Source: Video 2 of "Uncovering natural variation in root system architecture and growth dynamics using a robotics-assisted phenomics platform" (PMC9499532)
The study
The authors grow Arabidopsis thaliana in thin, soil-filled, flat vessels (rhizotrons, sheets 15 × 30 cm). A robot waters them with luciferin and loads them into a luminescence imager, and software measures root system architecture over time.

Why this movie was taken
It belongs to a first, densely sampled time course of six natural accessions. Panels, left to right: Bay-0, Col-0, Est1, Sha, Tottarp-2, Tsu1 (the text calls the last Tsu-0). All carry ProUBQ10:LUC2o, a constitutive luciferase, so signal marks roots; soil is dark. Particles can interrupt the signal, and it weakens in older tissue. The processing pipeline adds each day's image to earlier ones; whether this was done for the movie is not stated. In the matching figure each colour is one of five replicate plants overlaid; the movie probably uses the same scheme. Plants were imaged daily, 9 to 31 days after sowing (DAS, printed), with luciferin every 6 days. No scale bar; vessel size limits width and depth.

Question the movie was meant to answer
How does the root system of each accession develop over time, and how do the accessions compare?

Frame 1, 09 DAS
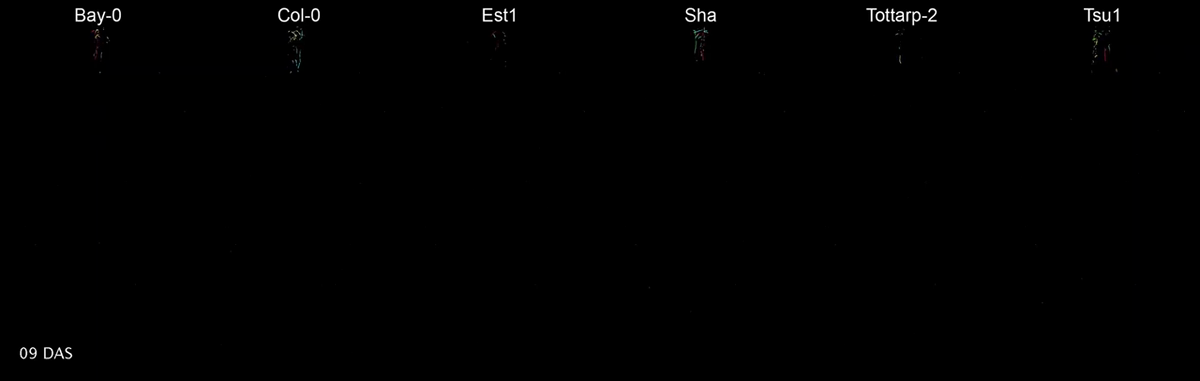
Each Arabidopsis seedling builds its root system from one embryonic primary root. Its tip meristem supplies new cells, which elongate and drive the tip down through the soil, while pericycle cells behind it can found lateral roots that spread sideways and branch again. Auxin transport and gravity sensing help set how steeply these axes grow, and natural accessions carry gene variants that shift the balance between depth, branching and spread. Here ProUBQ10:LUC2o makes the living root emit light wherever luciferase meets luciferin, oxygen and ATP, so the signal reports metabolically active root tissue rather than any particular cell type. The experiment asks how the six genotypes diverge over three weeks.

At 9 DAS all six accessions are still seedlings with shallow roots, confined to roughly the top tenth of the soil. The signal forms short, broken, near-vertical tracks, as expected of young primary roots partly hidden by soil particles, and no lateral roots can be resolved. Col-0 and Tsu1 seem to reach slightly deeper, while Est1 and Tottarp-2 show less signal; this could reflect later germination, slower elongation or merely weaker luminescence. The isolated specks deeper down recur at matching places across panels, so they are probably detector noise, and the deep soil is not yet visibly colonised.

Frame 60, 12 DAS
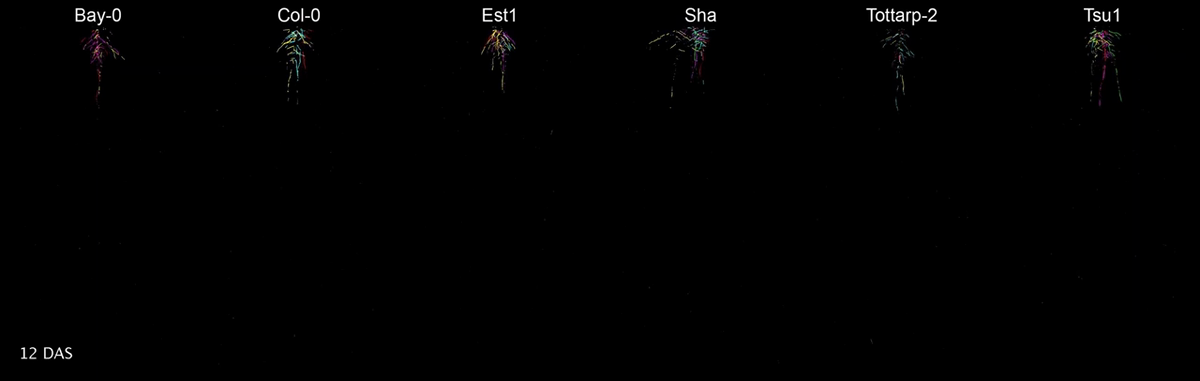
All six accessions have moved from building a main axis to branching as well. Oblique roots now fan out from the oldest part of each system near the surface, while steep axes lead downward with few visible branches. This fits lateral roots emerging first from mature tissue, where pericycle founder cells have had time to form primordia and push through the overlying layers. Their shallow angles suggest that laterals hold a less vertical growth angle than the primary root, so the plant explores topsoil and depth together.

The deepest tracks now reach about a sixth to a fifth of the soil depth, having advanced roughly 1 cm per day if each panel spans the 15 cm sheet. Tottarp-2 is among the deepest, so its weak signal at 9 DAS did not mean slow elongation; Est1 remains slightly shallower. Sha spreads far to one side, but nearly all of that signal comes from a single replicate whose main axis lies on the same side, so it is not yet an accession trait. The multiple steep axes, clearest in Tsu1, are probably primaries of overlaid replicates, so crown density overstates branching per plant. No lit root fades between days, so the images are probably cumulative and show where roots have been, not only what is alive now.

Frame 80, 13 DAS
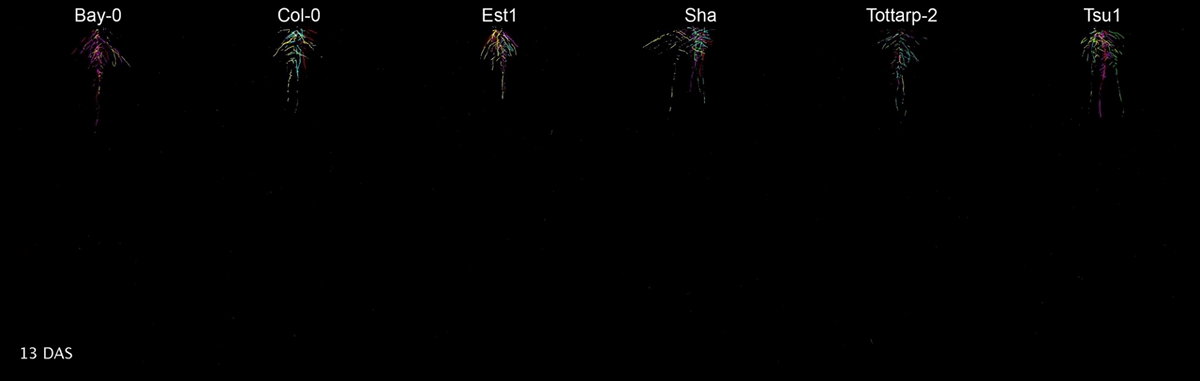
Each system is both deepening and branching further back, with the branching front following the growing tip. In Tsu1, one main axis lengthens by roughly 0.8 cm in a day, assuming a 15 cm sheet per panel. It also gains short side roots on a stretch that looked bare at 12 DAS, while the part nearest the tip stays unbranched. This fits laterals emerging only after the tissue has matured: founder pericycle cells need time to divide and break through the outer layers. The delay probably reflects auxin-guided priming near the tip followed by days of primordium growth, neither visible here.

Existing laterals lengthen as well, but in Tottarp-2 the clearest one gains less than the Tsu1 axis. Bay-0 now has the deepest track, at about a quarter of the soil depth. Its large apparent jump may partly be a faint tip missed yesterday, so one day cannot establish faster elongation. Est1 remains shallowest, and Sha's one-sided spread still comes mainly from one replicate.

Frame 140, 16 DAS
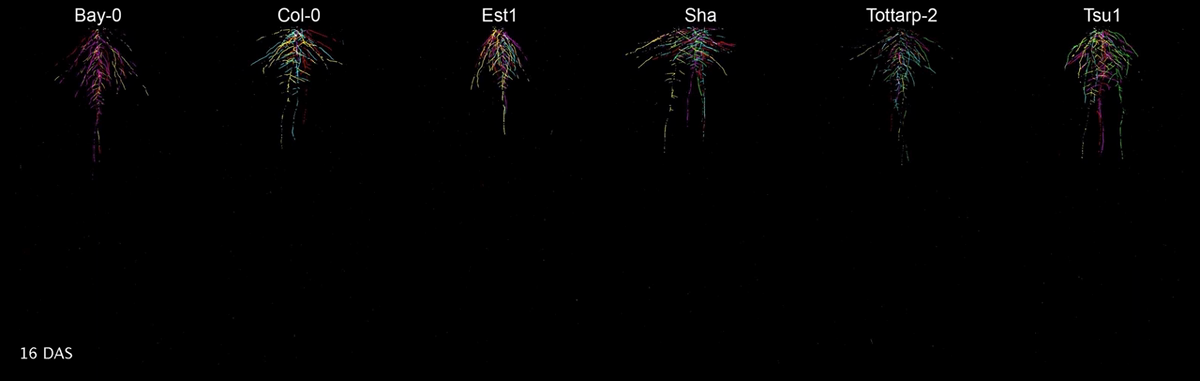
All six accessions now pair steady primary elongation with expansion of the lateral system. Main axes advance about 1 cm per day at the earlier scale, reaching roughly a quarter to just over a third of the soil depth, which fits tip meristems and elongation zones still supplying growth steadily. Est1 remains shallowest, yet over these three days it advances as fast as Col-0 and only slightly slower than Tsu1, so its deficit is probably mostly a late start. Bay-0's track barely deepens on the last day, so it no longer clearly leads Tottarp-2 and Tsu1; a dim tip could explain this.

Older laterals lengthen into wide crowns in Bay-0, Col-0 and Sha, while those of Est1 and outer Tsu1 turn steeply downward and stay narrower. This probably reflects different gravitropic set-point angles, set by a balance between gravity-driven bending and an auxin-dependent opposing response. Sha's early one-sidedness has eased as laterals of its other replicates fill the other flank. In Tsu1, new laterals emerge further down, but the distal axes remain largely unbranched, supporting the maturation delay.

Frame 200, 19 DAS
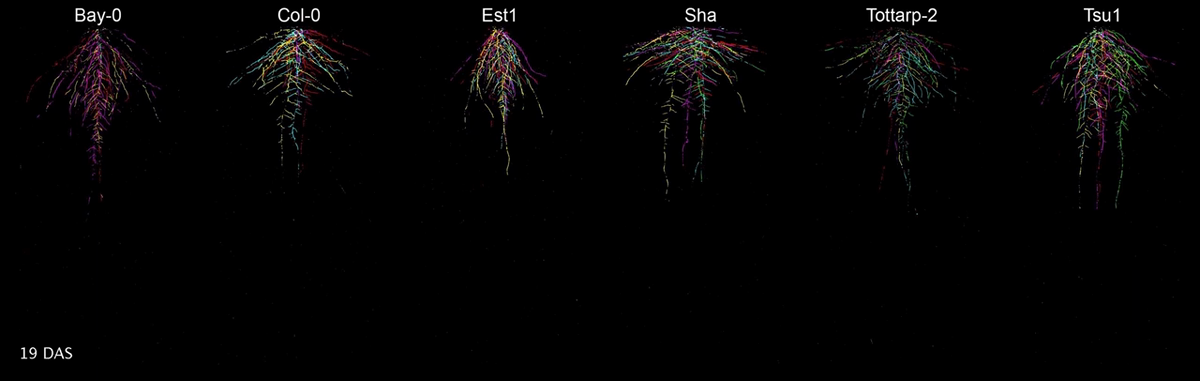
Root growth now goes increasingly into the lateral system while most primaries keep descending. Est1's axis advances about 1 cm per day, while Sha, Tottarp-2 and Tsu1 advance about 1.2 to 1.3 cm per day, reaching roughly 40–50% of the soil depth. Est1 is therefore beginning to lose ground through slower elongation as well as its late start. Col-0's deepest clear track barely advances after 17 DAS, through either a real slowdown or a dim or hidden tip.

In Sha, a stretch of axis bare at 16 DAS bears short laterals by 19 DAS while the tip region stays bare, which strengthens the maturation-delay reading. Est1's deepest tip curves one way and then back, probably deflection by soil followed by gravitropic correction. One of its outer laterals flattens locally, so growth angle is not fixed by genotype alone.

I earlier called Tsu1 narrow; its spread has since nearly doubled, leaving Est1 the clearly narrow accession.

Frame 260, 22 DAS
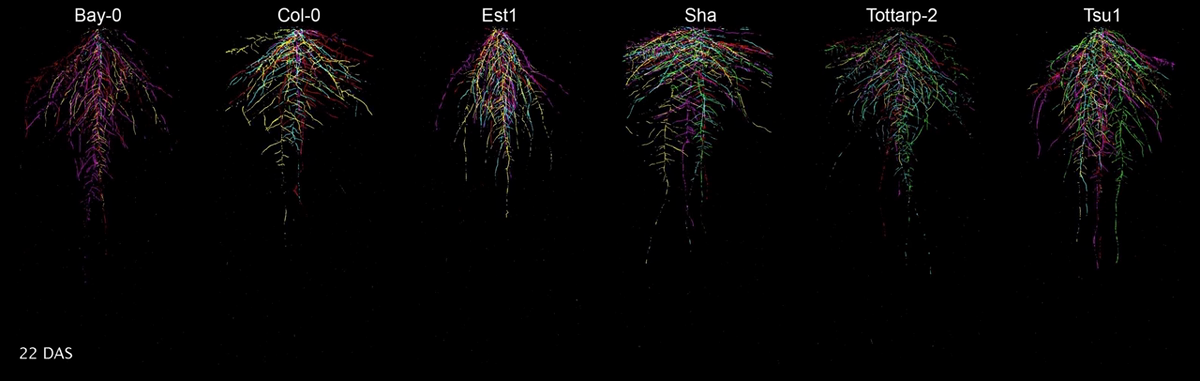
The root systems are now filling the soil from both ends: laterals colonise the flanks while main axes continue down. In Sha, a previously bare stretch gains side roots and the older laterals above it lengthen. Its outer axis veers sideways, probably around an obstacle, and stays oblique.

Sha, Tottarp-2 and Tsu1 now descend about 1.5 cm per day, roughly a fifth or more faster than over the previous three days, while Est1 covers nearly a third less depth than they do. Est1's lag therefore no longer looks like only a late start. One of its steep laterals descends clearly faster than its primary, so laterals now also carry growth to depth. Col-0's track is next visible much deeper, so its apparent stall was probably a hidden tip.

Crowns in five accessions now stop at the same width and at the same place within their panels, and outer Tsu1 laterals turn down there, so the vessel walls probably limit spread. In an earlier study with this type of vessel, Col-0 grew undisturbed by sides or floor for about 21–23 days (PMC4589753). The edge clamps and spacers probably leave only about 11–12 cm of the sheet's width open to view.

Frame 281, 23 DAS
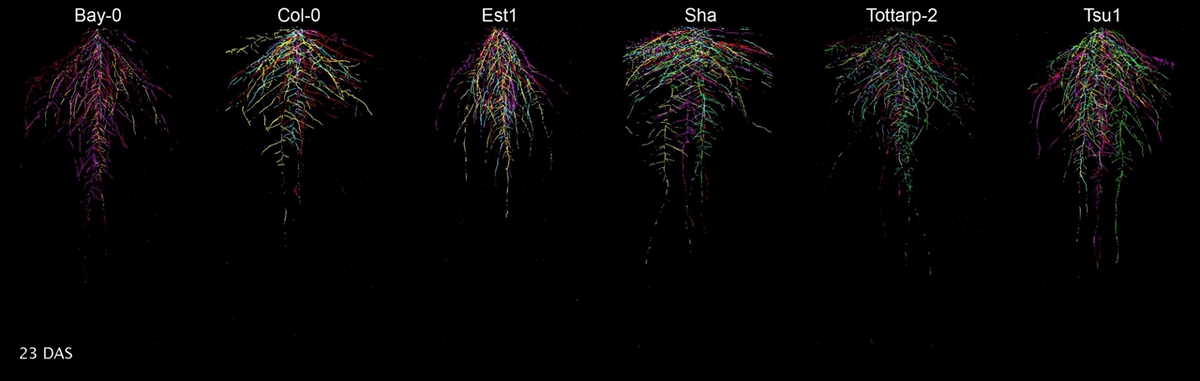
None of the six root systems visibly grows between the 22 and 23 DAS labels: main axes end at the same depths, no bare stretch gains laterals, and crowns keep their width. A simultaneous arrest is very unlikely, because tips in several accessions had been advancing by a centimetre or more per day, and separate plants in separate vessels would not all stop together. Even the gaps along roots and the isolated specks match, so the 22 DAS image is probably still displayed under the new label, and this interval says nothing about growth rate.

The standing architecture still records developmental order. In Bay-0, laterals shorten from the crown toward the deep axis tips, forming a herringbone, as expected if they emerge in sequence behind the descending meristem. The distal axes of Tsu1 and Tottarp-2 remain largely bare, consistent with the maturation delay.

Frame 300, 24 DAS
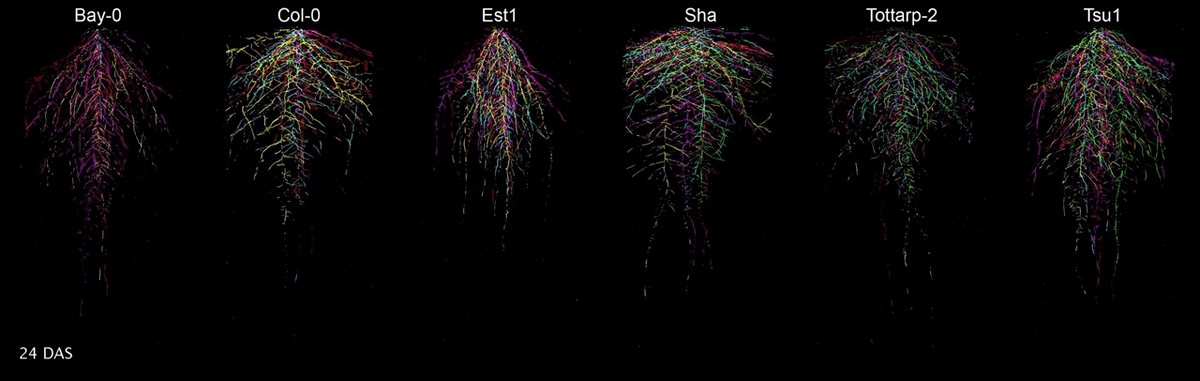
All six root systems extend deeper and fill in behind their tips. Most main axes gain about 2.5 to 3 cm, too much for one day at earlier rates but reasonable for two, which supports the 23 DAS image being a repeat. Spread over two days, this is 1.2 to 1.6 cm per day. The deepest Bay-0 and Tottarp-2 tips now lie at roughly three-quarters of the soil depth, so several centimetres of soil probably remain below them.

Est1's primary gains about as much as those of Sha and Tsu1, so the accession remains shallowest without clearly falling further behind. Its steep laterals nearly keep pace, and an outer one exceeds the primary while side roots appear on its older stretch. Laterals therefore act as additional deep axes that branch in turn, presumably through their own tip meristems and pericycle. In Col-0, a flank lateral descends steeply, and formerly sparse lower axes gain branches, though some may previously have been too dim to detect.

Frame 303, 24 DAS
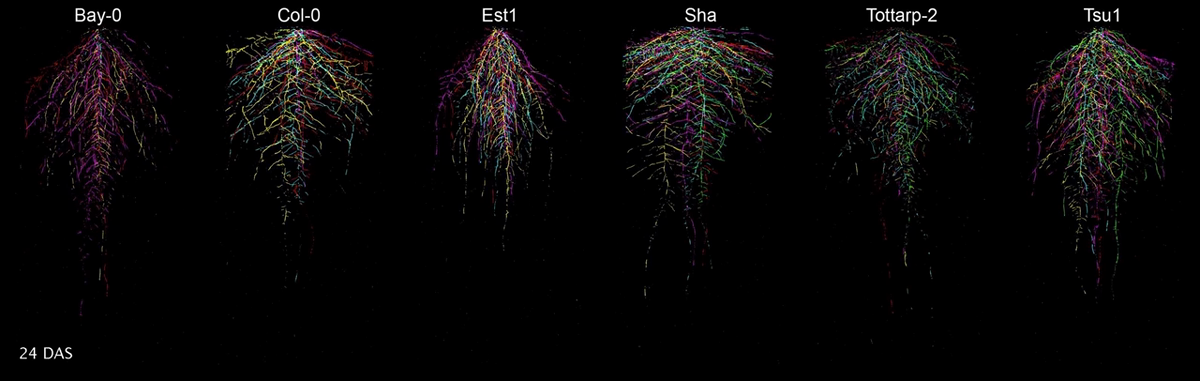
None of the six root systems visibly grows here: axis tips, lateral lengths and even the gaps along the roots in Bay-0 are unchanged. Both frames carry the 24 DAS label, so they probably show the same daily image. The stillness therefore says nothing about whether meristems or elongation zones have slowed.

The standing systems do show how differently the accessions distribute their laterals. Sha sends many laterals almost horizontally through the topsoil to the flanks, leaving a few sparsely branched axes to reach depth. Est1 instead carries several steep, nearly parallel laterals close to its primary, which has reached a little over half of the soil depth. This contrast supports a steeper lateral set-point angle in Est1, although overlaid replicates make both systems look denser than one plant would, and the walls probably cut Sha's spread short.

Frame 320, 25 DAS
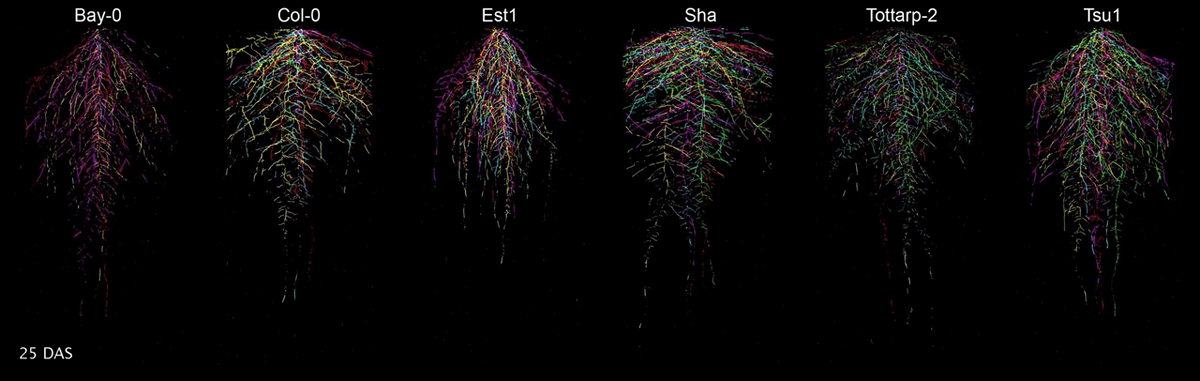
Root systems are branching behind tips that still descend, clearest in Sha. Its outer axis was nearly bare over its oblique lower stretch at 24 DAS and now bears many short side roots, supporting delayed lateral emergence. Founder cells there were probably primed days ago, so many primordia break out almost together. This stretch lies just below mid-frame, where signal drops abruptly in all six panels, so some side roots may have been present but too dim. An older lateral on this axis lengthens about 1 cm toward its neighbour, and laterals near the crown gain side branches of their own.

A Sha lateral at the flank now runs down and inward for about 2 cm, supporting a wall that redirects roots rather than stopping growth.

Main axes in Col-0, Est1 and Tsu1 descend about 1 to 1.3 cm, so Est1 stays shallowest. Signal below Sha's outer axis appears about 2.5 cm deeper, too large a step to read confidently as one day's elongation; a missed tip is likely. Bay-0's deepest limit barely changes while its second axis catches up, possibly because its leading tip has met an obstacle or is too dim.

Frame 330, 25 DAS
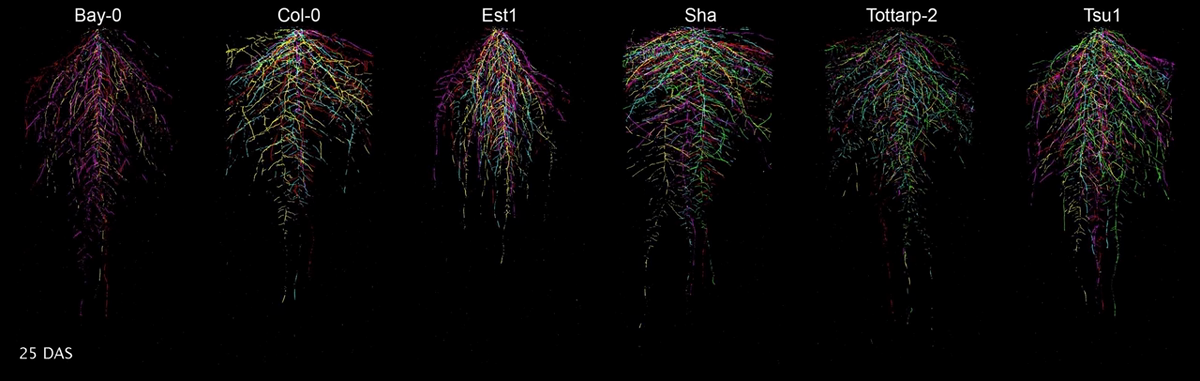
None of the six root systems grows here. Axis tips, bare distal stretches and Bay-0's herringbone of laterals all match, and both frames carry the 25 DAS label, so the same daily image is probably being held and says nothing about growth rate.

The standing architecture does allow a rough estimate of the maturation delay. Col-0's leading axes stay without visible laterals for about 6 cm behind their tips. At 1.2 to 1.6 cm of elongation per day, that tissue is up to about four or five days old, a plausible time for primed pericycle cells to divide, build a primordium and break out through the overlying layers. Est1's primary has a bare zone only about half as long, which could mean slower elongation, earlier emergence or neighbouring roots filling the gap. Short, dim laterals may be missed, especially in the dimmer lower half of the vessel, so these delays are probably upper estimates.

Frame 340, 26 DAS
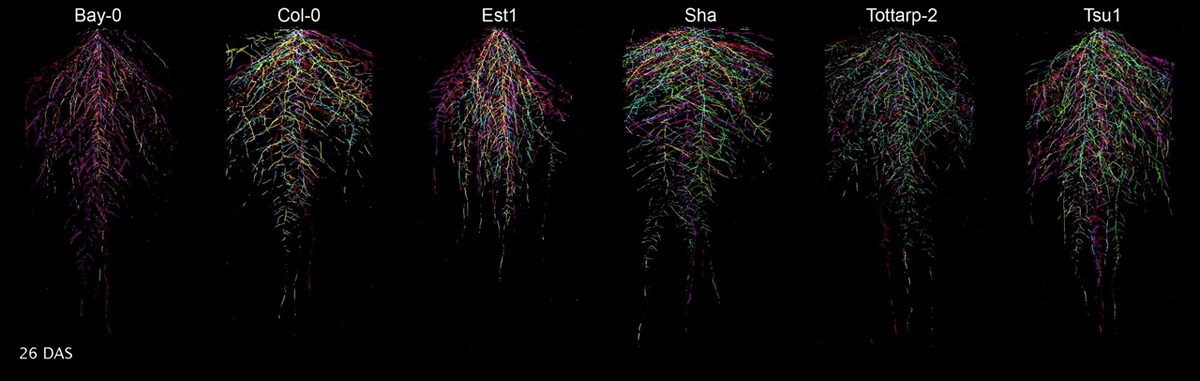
Deep growth continues in most accessions while their laterals branch in turn. The leading axes of Bay-0, Col-0, Est1 and Tsu1 descend roughly 1 to 1.5 cm, so their tips are probably still producing and elongating cells. Bay-0's renewed advance means its leading tip had not been stopped for good at 25 DAS; dim signal or a brief slowdown is likelier. Tottarp-2's deepest limit moves less, for reasons the signal does not show.

Second-order branching is clearest on outer laterals of Est1 and Col-0, where short side roots appear on older stretches well behind still sparsely branched tips. Laterals therefore seem to follow the primary's maturation delay, presumably with their own pericycle founder cells. One outer Est1 lateral extends only about half a centimetre while inner steep ones gain about 1 to 1.4 cm, and one curves sideways near its tip, probably around an obstacle. Col-0's flank lateral gains side roots with little clear lengthening, suggesting that branching need not track tip advance day by day.

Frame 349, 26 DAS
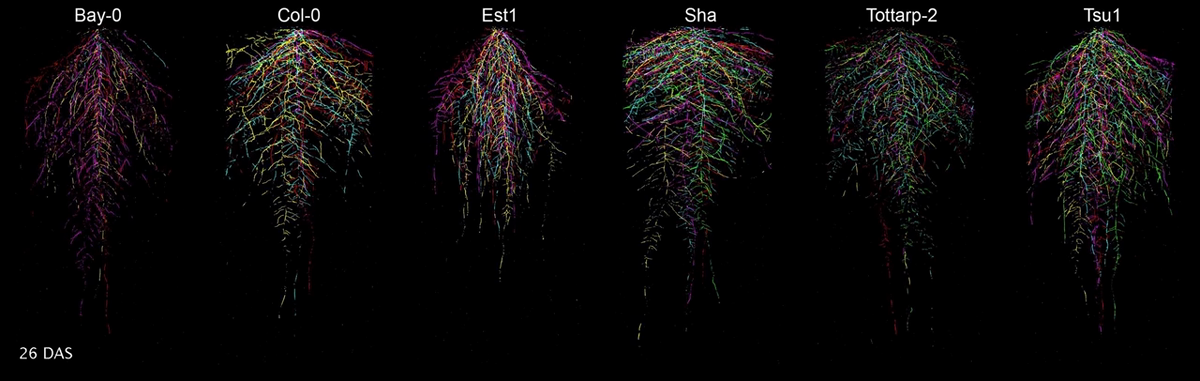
None of the six root systems visibly grows here: axis tips, bare distal stretches and Bay-0's laterals are unchanged. Both frames carry the 26 DAS label, so one daily image is probably being held, and the stillness says nothing about meristem activity or elongation.

The standing roots do test the scale. Sha's outer axis has its lowest signal slightly more than twice the maximum crown width below the surface, deeper than a sheet of 15 × 30 cm could hold if the crowns spanned all 15 cm. The walls therefore confine visible roots to less than 15 cm, which supports an opening of about 11–12 cm between hidden edges.

At that scale Sha's axis has reached about 24 cm and may be nearing the base of the soil, while Est1's primary, about four-fifths as deep, still has more unexplored soil below it.

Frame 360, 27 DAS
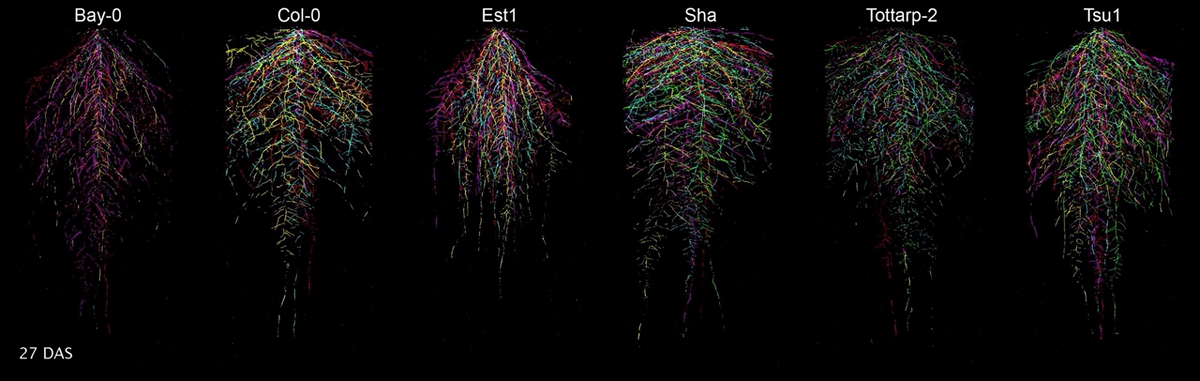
Deep exploration is slowing in most accessions, while younger laterals keep filling the soil behind. Col-0's leading axes and the inner Sha axes still descend about 1.5 cm, but the deepest signal in Bay-0, Tottarp-2 and Sha's outer axis hardly moves. Tips of five accessions now end at nearly the same depth, about 24 cm. Independent meristems are unlikely to stop together by chance, so something in the deep soil is probably limiting them: the floor, or wet soil near the base. In an earlier study using this kind of vessel, racks stood in about 2 cm of water (PMC4589753), and low oxygen slows Arabidopsis primary roots partly by repressing meristem regulators (PMC7464498). Either way, depth becomes a poor comparison between these accessions. Est1 remains about 3 cm shallower, and its primary and several steep laterals still descend.

In Sha, mid-depth laterals extend about 1.5 to 2 cm into a formerly sparse flank, matching the inner axes' pace, so their own meristems and elongation zones are probably fully active. Side roots on the lower outer and inner axes also lengthen, more modestly, and a few appear lower on the inner axes, again above bare ends.

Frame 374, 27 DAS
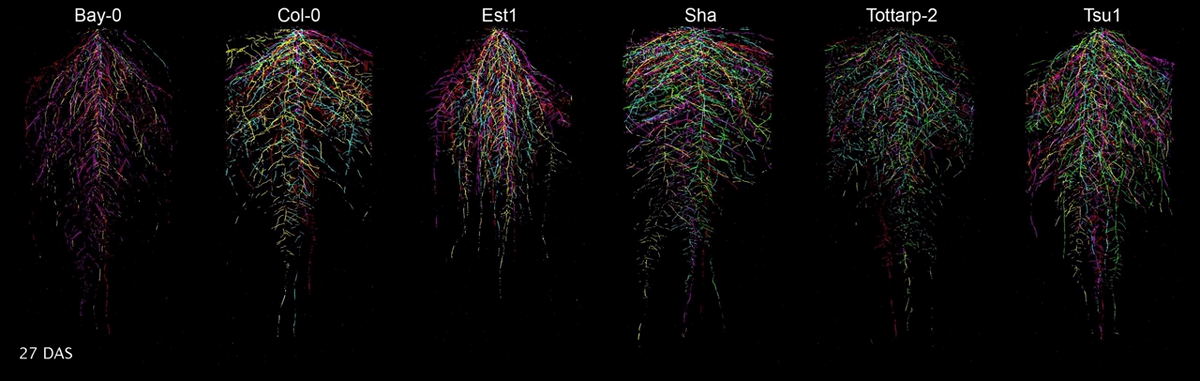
None of the six root systems visibly grows here: Bay-0's laterals, the deep axis tips and the bare distal stretches all stay the same. Both frames carry the 27 DAS label, so one daily image is probably being held, and this says nothing about meristem or elongation activity.

The standing axes do offer a check on whether deep tips have stopped. Col-0's leading axes and Sha's outer axis still end in several centimetres without clear laterals. If the maturation delay is about four or five days, tissue that young was made recently, so any arrest must also be recent. A stopped tip adds no new tissue, while primordia behind it could keep maturing, so laterals should then close in on these ends. Tips that are still elongating would instead keep a bare zone, although dim side roots could hide the difference.

